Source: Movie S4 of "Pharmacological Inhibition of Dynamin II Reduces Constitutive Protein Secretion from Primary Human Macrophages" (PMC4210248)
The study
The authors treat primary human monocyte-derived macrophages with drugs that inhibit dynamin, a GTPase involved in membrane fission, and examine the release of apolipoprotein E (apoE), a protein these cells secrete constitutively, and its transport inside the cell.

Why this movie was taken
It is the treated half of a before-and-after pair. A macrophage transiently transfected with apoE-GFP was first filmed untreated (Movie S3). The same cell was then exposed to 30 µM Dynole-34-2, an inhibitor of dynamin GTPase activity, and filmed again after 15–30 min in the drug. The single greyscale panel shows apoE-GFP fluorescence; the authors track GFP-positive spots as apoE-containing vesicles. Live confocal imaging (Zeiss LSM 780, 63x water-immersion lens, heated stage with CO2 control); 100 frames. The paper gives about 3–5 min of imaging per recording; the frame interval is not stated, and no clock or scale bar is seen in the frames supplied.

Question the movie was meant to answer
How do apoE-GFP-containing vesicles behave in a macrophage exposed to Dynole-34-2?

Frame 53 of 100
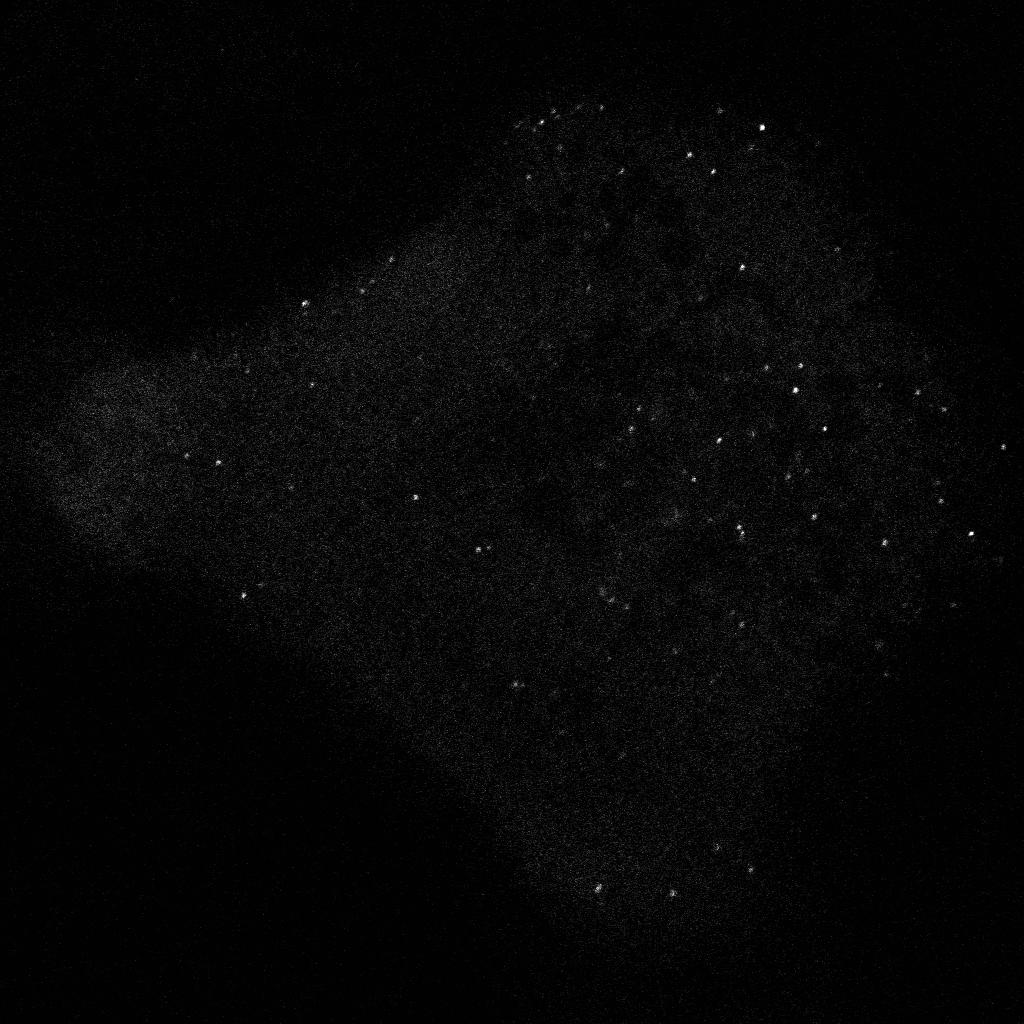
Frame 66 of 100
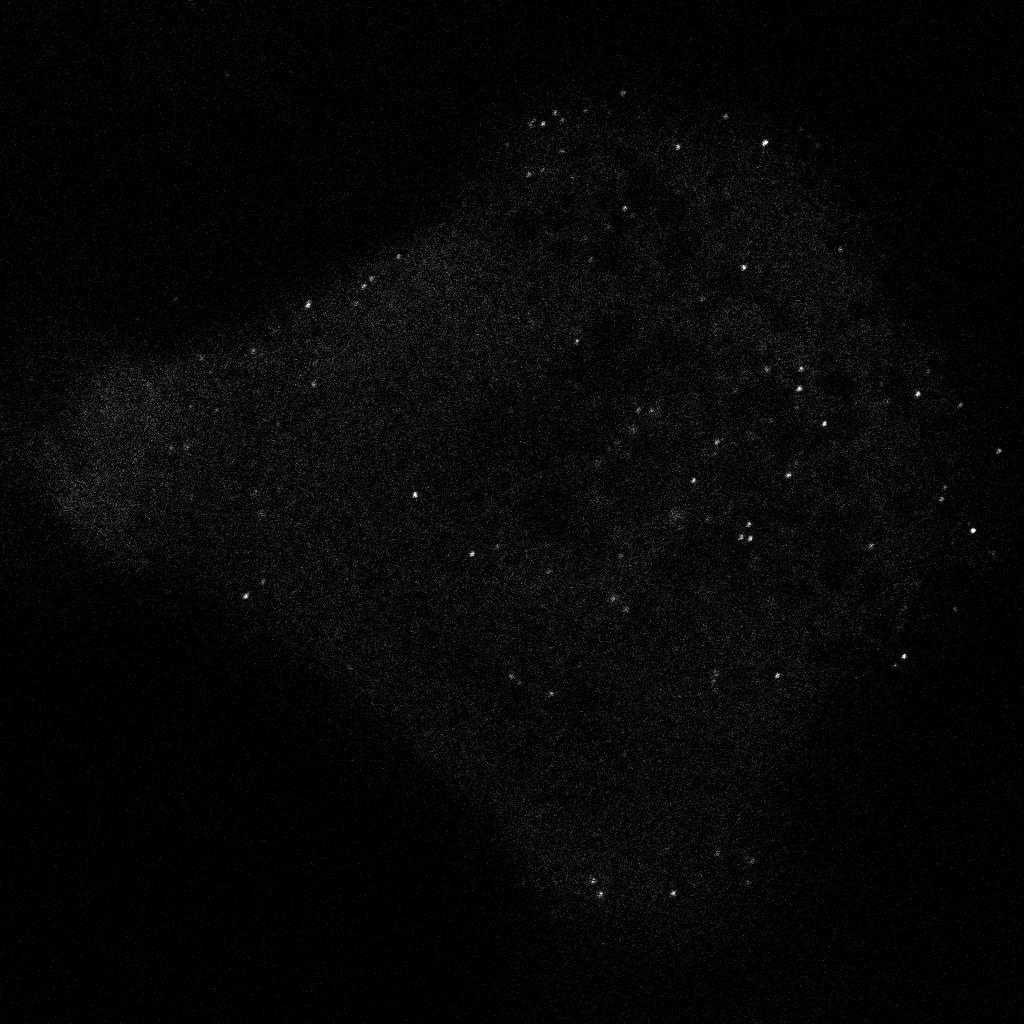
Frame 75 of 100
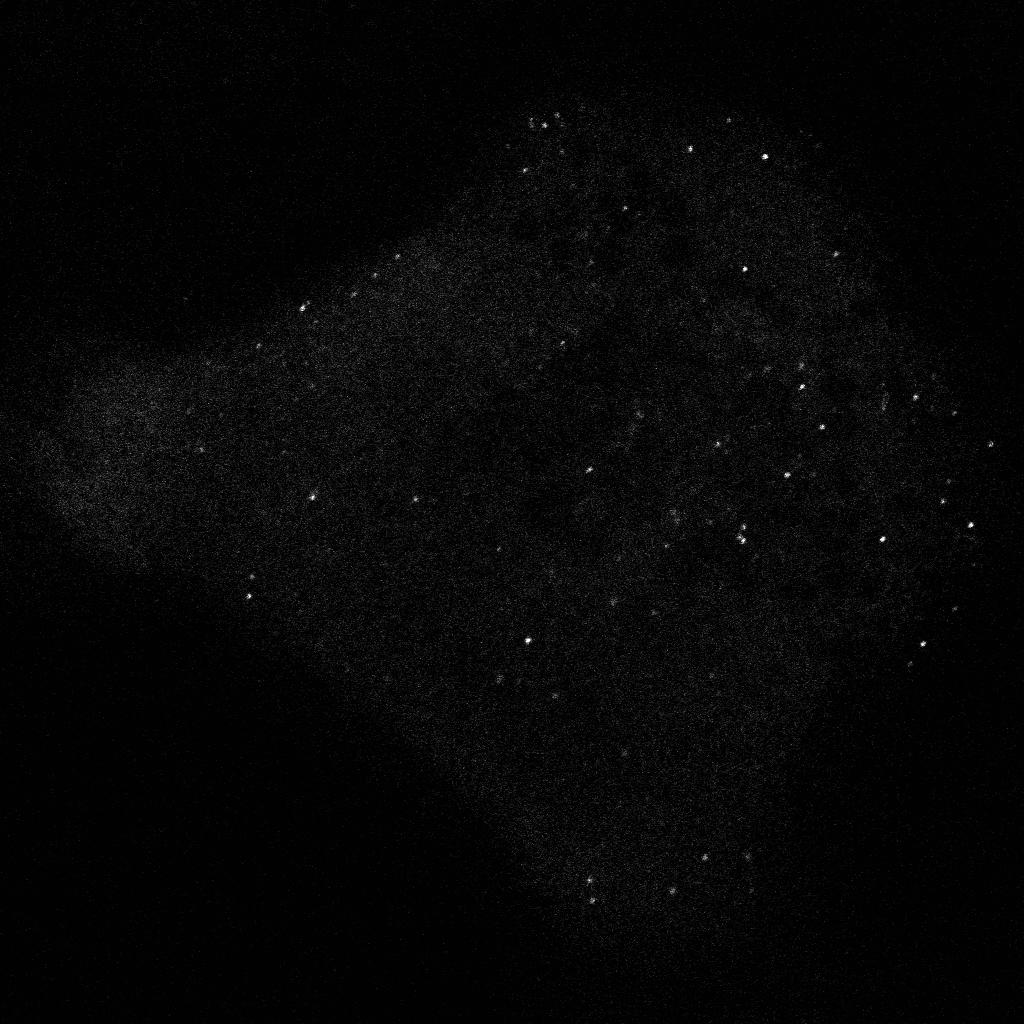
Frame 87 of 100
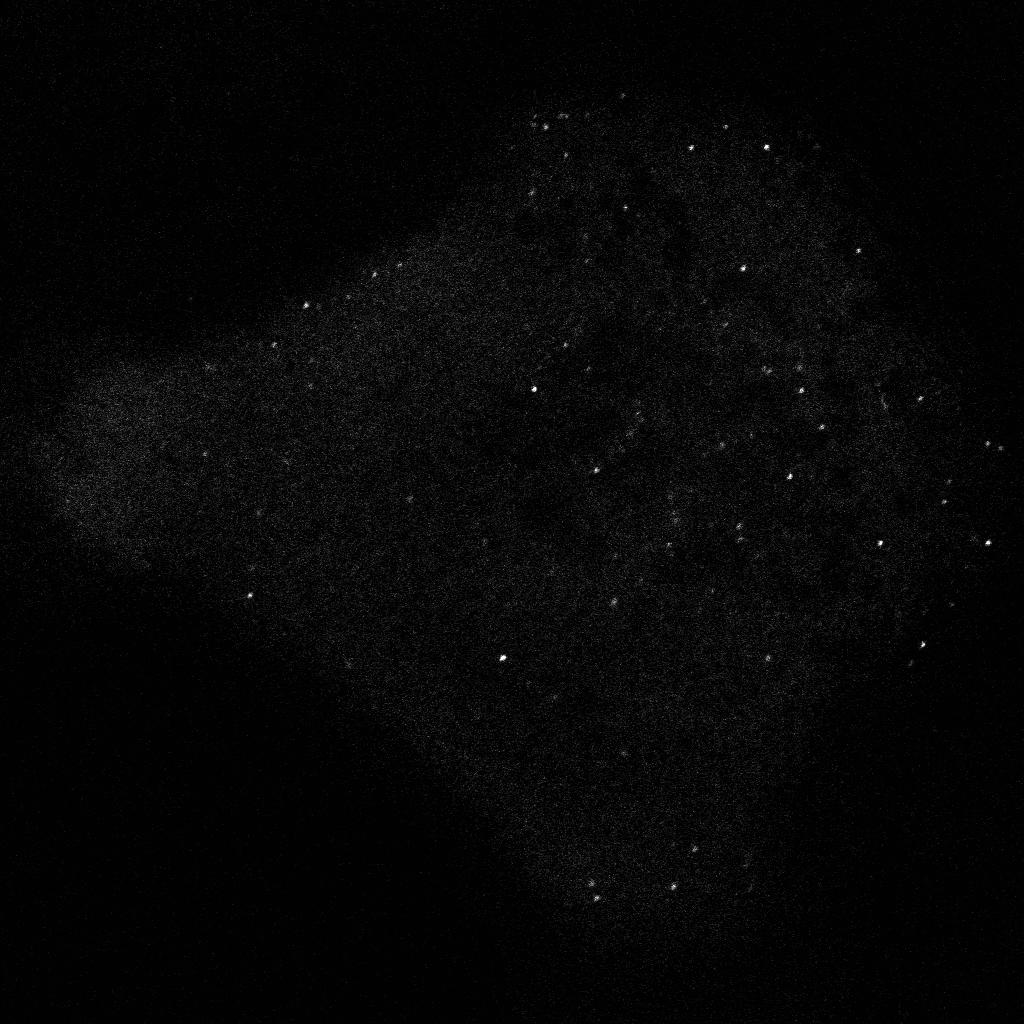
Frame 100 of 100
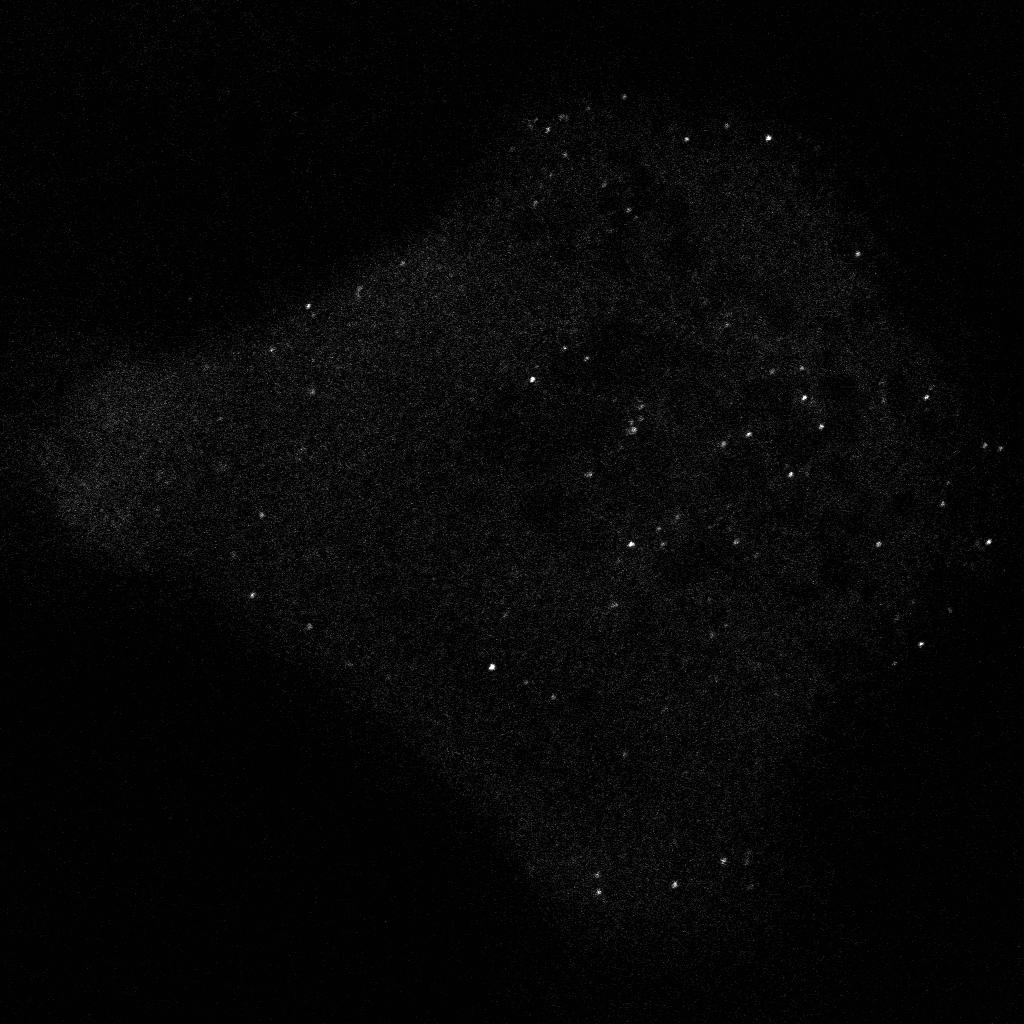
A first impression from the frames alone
A faint thin thread of apoE-GFP appears late and persists among point-like vesicles. Seen: in the close-ups from about frame 68-71 to frame 88, and faintly to about 97, a short, narrow, slightly curved streak stays at almost one place, roughly along the same axis. I do not recognise it there in the early close-ups. A runner would blur in one frame and then be gone, so the persistence suggests a structure. Established: blocking dynamin can leave membrane necks uncut, producing tubules. Inference: this could be an apoE-containing tubule forming or entering focus under Dynole-34-2. It could also be signal along the rim of an adjacent dark rounded void, or an ER strand. It is near the noise limit, and the notes describe only round vesicles.

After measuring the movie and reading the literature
Short beaded apoE-GFP streak lingers in drugged macrophage
In one drug-treated human macrophage, one faint, beaded, stretched apoE-GFP object appears late, wobbles in place for about 22 frames and then shortens; it is real, but whether it is one small tubule or a row of dim vesicles is unresolved, and nothing measured ties it to blocked dynamin.

First, what went against this report or could not be tested. A fit with simulated controls disfavours one smooth thread: three dots described the object best in 12 of 22 frames, a curved rod in 9, two dots in 1, whereas simulated smooth rods were called rods in 19 of 22. Whether the drug causes it cannot be tested with one cell per drug.

Macrophages send apoE to the surface in small carriers that look like dots. The first reader saw a thin thread among them late in the Dynole-34-2 movie and asked whether it could be a membrane tubule left uncut.

Something elongated is really there: one object in one cell. A tracker applied equally to all movies finds it in 22 of 22 frames, 68-89. It is mostly 14-25 px long and about 5 px wide, beside a round vesicle of about 7 x 6 px, and 10-18 noise SD bright. The site is flat through frame 60, then signal about doubles. It appears at frame 61 as an oblique streak, swings upright by frame 70, rocks between 55 and 127 degrees, and shortens after about frame 91. The rocking speaks against the rim of the nearby void.

Two readings remain close: one short, unevenly filled carrier (48%) or a row of at least three dim vesicles (40%). Joined ends while it rocks, and 9 of 22 frames fitting a rod against 1 of 22 for simulated triplets, favour the first; the beading favours the second. A resolved cluster elsewhere in this cell also passes as elongated for 13 frames.

The dynamin reading stays unlikely (5%). There is no bright parent compartment, and the streak arose beside, not out of, the one faint neighbouring dot. In the Dynole pair, rod-like objects halve, from 61.9 to 30.5 per 1000. The MiTMAB pair goes the other way: 65.6 to 93.4 per 1000, with 4 versus 0 tracks of 10 or more frames and a parked body with a tail. Over both pairs such long tracks number 7 in drug and 2 untreated, but several are spot clusters. The paper reports slower vesicles in the drug; by inference that alone would let stretched objects linger.

The paper describes no tubules and shows no image of this cell. Nearest is TNF leaving the macrophage Golgi in tubular carriers (PMC3578815); uncut endosomal tubules under dynasore are also known (PMC3091875). What is left is a single ambiguous example with apoE.

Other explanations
1. Three or more dim vesicles side by side, jiggling together: about 40%. For: three dots best in 12 of 22 frames; beaded frames 72, 82, 84; a real cluster at (742,531) in this cell also tracks as elongated for 13 frames. Against: smooth streak in 9 of 22 frames; simulated triplets rarely look like that.
2. Dynamin-dependent uncut tubule: about 5%. For: in S2 (MiTMAB) rod-like objects rise to 93.4 per 1000 from 65.6 in S1, tracks of 10+ frames 4 versus 0, and a tailed body at (544,280) is parked for about 34 frames; across both pairs tracks of 10+ frames are 7 in drug versus 2 untreated, though several are spot clusters. Against: for Dynole itself rod-like objects fall from 61.9 (S3) to 30.5 per 1000 (S4) and tracks of 5+ frames from 13 to 8 (same direction); no bright parent, only a dot of about 635 counts versus 3300-4300 for parked vesicles; the streak appeared 11-17 px from that dot and oblique, not growing out of it.
3. Void rim: about 3%. Against: void present earlier without a bright rim; axis swings over 60 degrees.
4. ER strand: about 2%. Against: sudden onset.
5. Scan blur or noise: about 2%. Against: 22 of 22 frames, changing orientation.

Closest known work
Nearest: PMC3578815 (opened): in live macrophages TNF leaves the TGN in tubular carriers marked by Rab6-GFP and p230. Same: elongated secretory carriers in macrophages without dynamin inhibition. Differs: TNF not apoE, mouse line, near the Golgi, no drug. PMC3091875 (opened): under dynasore, transferrin tubules form on early endosomes but do not detach. Same: tubules under dynamin inhibition. Differs: endocytic cargo attached to a visible vacuole. PMC10411793 (opened): live tagged apoE in hepatocytes as puncta with CD63 endosomes; passages read mention no tubules. PMC8469281 (opened): Dynole-34-2 and MiTMAB block Rab10 reorganisation in CMV infection; no apoE. PMC11811055 (opened): dynasore and Golgi exit, other cargo. PMC3251589 and PMC8203412: abstract openings only. Left as new: at most one beaded, elongated apoE-GFP object in a human macrophage.

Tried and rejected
Single-frame noise (10-18 SD over 20+ frames). Drift or focus jump at onset. Fixed void rim. Integrated intensity for growth versus folding: too noisy (SD about 810 against a gain of about 2000). Call-20 counts of even elongated objects: that linker recovered this object in only 4 frames, so replaced by a check, which recovers it in 22 of 22. Call-33 three-model fit: straight rod only and the crop touched the upper dot, so redone in a check with a curved rod, the dot excluded and simulated controls. The smooth single thread of the first report is withdrawn. S3 (641,439) region not used as a match: perinuclear Golgi-like membrane. Tests that could not be run: z position, membrane or compartment identity, drug dependence over many cells.

